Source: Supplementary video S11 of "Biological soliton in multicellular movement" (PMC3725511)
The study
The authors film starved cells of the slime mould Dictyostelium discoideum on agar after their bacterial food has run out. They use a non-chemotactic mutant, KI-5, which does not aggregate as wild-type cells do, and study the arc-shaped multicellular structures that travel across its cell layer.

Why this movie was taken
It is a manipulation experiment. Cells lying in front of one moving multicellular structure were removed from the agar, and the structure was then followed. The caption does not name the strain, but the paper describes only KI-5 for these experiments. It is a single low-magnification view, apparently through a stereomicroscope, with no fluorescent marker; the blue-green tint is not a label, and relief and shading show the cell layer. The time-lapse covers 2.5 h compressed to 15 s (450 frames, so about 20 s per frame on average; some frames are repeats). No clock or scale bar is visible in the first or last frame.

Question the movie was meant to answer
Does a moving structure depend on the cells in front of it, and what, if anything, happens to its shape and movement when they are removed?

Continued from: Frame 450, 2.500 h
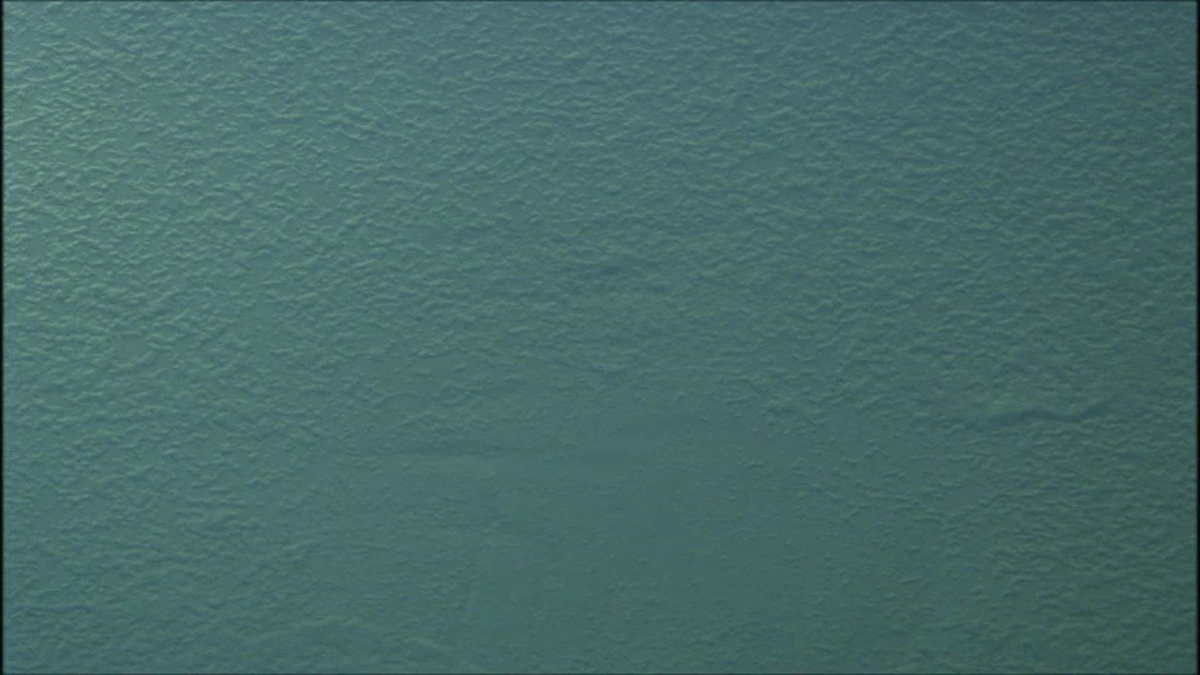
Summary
Starved amoebae travel as a cohesive arc-shaped ridge through a layer of similar cells. The ridge probably persists by taking up cells in front and leaving others behind: rough cell layer always lies behind it, but single-cell exchange is not resolved here. In later work on KI cells, bands moved faster than their own cells (about 0.5 against 0.38 µm/s), building at the front and coming apart at the back; they depended on cells following the tails they touch, and tgrB1-null cells made no bands (PMC7213982). No streaming toward the ridge is visible, which fits local contact better than long-range attraction.

From 0 to about 1.1 h every part of the band kept a nearly constant pace, including its middle over thinned ground, and early weak stretches healed. The middle reached the barest agar at about 0.69 h, still continuous. Its relief at one gap edge had halved by 0.9 h. It segmented at 1.10 h, became a loose fringe and began to lag by 1.24 h, and never rebuilt a raised ridge; its margin then crept at roughly half the ridge's pace. The flank opposite the junction faded from the gap outward between about 1.2 and 2.1 h. The junction pile, with dense cells ahead, kept its pace and most of its relief, and remained at 2.50 h as a short ridge. A second band entered beyond the gap at about 2.1 h, moving toward it at the same speed.

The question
The movie supports dependence on cells ahead well, but does not prove it. At 0.434 and 0.768 h the arc is continuous while some cells still lie before it. At 1.420 h the middle, facing stripped agar, is only a ragged margin, while ridges persist on both flanks. At 2.500 h the surviving ridge lies beside denser cells. Along the front, the relief kept at 1.4–1.7 h rises with the cell texture ahead (rank correlation about 0.8 over 27 stretches, which are not independent). Removal was therefore followed by loss of relief and cohesion, then of coordinated advance; the cells dispersed rather than vanished. In another film of the study, two bands on an intact layer stayed continuous for about an hour before meeting, so such breakdown is not inevitable. Still, the outer part of the opposite flank faded over nearly normal layer, scraping may have altered the agar, and this dish has no unscraped control.

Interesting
First, relief failed before speed. After reaching the barest agar the middle kept its pace for roughly 0.4 h while its ridge sank. Piled cells may act as a reserve. I am fairly sure of the order, less of its cause, because leftover cells remained. Labelling a few cells and clearing gaps of different widths would measure turnover and test whether thicker bands cross farther.

Second, the opposite flank failed progressively from the gap outward. Its inner part faced thinned ground, so scarcity can explain that; its outer part did not. A fragment may need a minimum length, or its exposed end may erode. The progression is clear; the explanation is a guess. Cutting bands to different lengths on intact layers, with uncut controls, would test it.

Third, weak stretches healed over populated ground, as between 0.52 and 0.60 h. Neighbouring cells may rejoin by adhesion, or the layer may resupply them. I am confident of the repair, not the mechanism. Tracking labelled cells would identify their source, and blocking contact only after a band has formed would test whether contact is needed for repair as well as for formation.

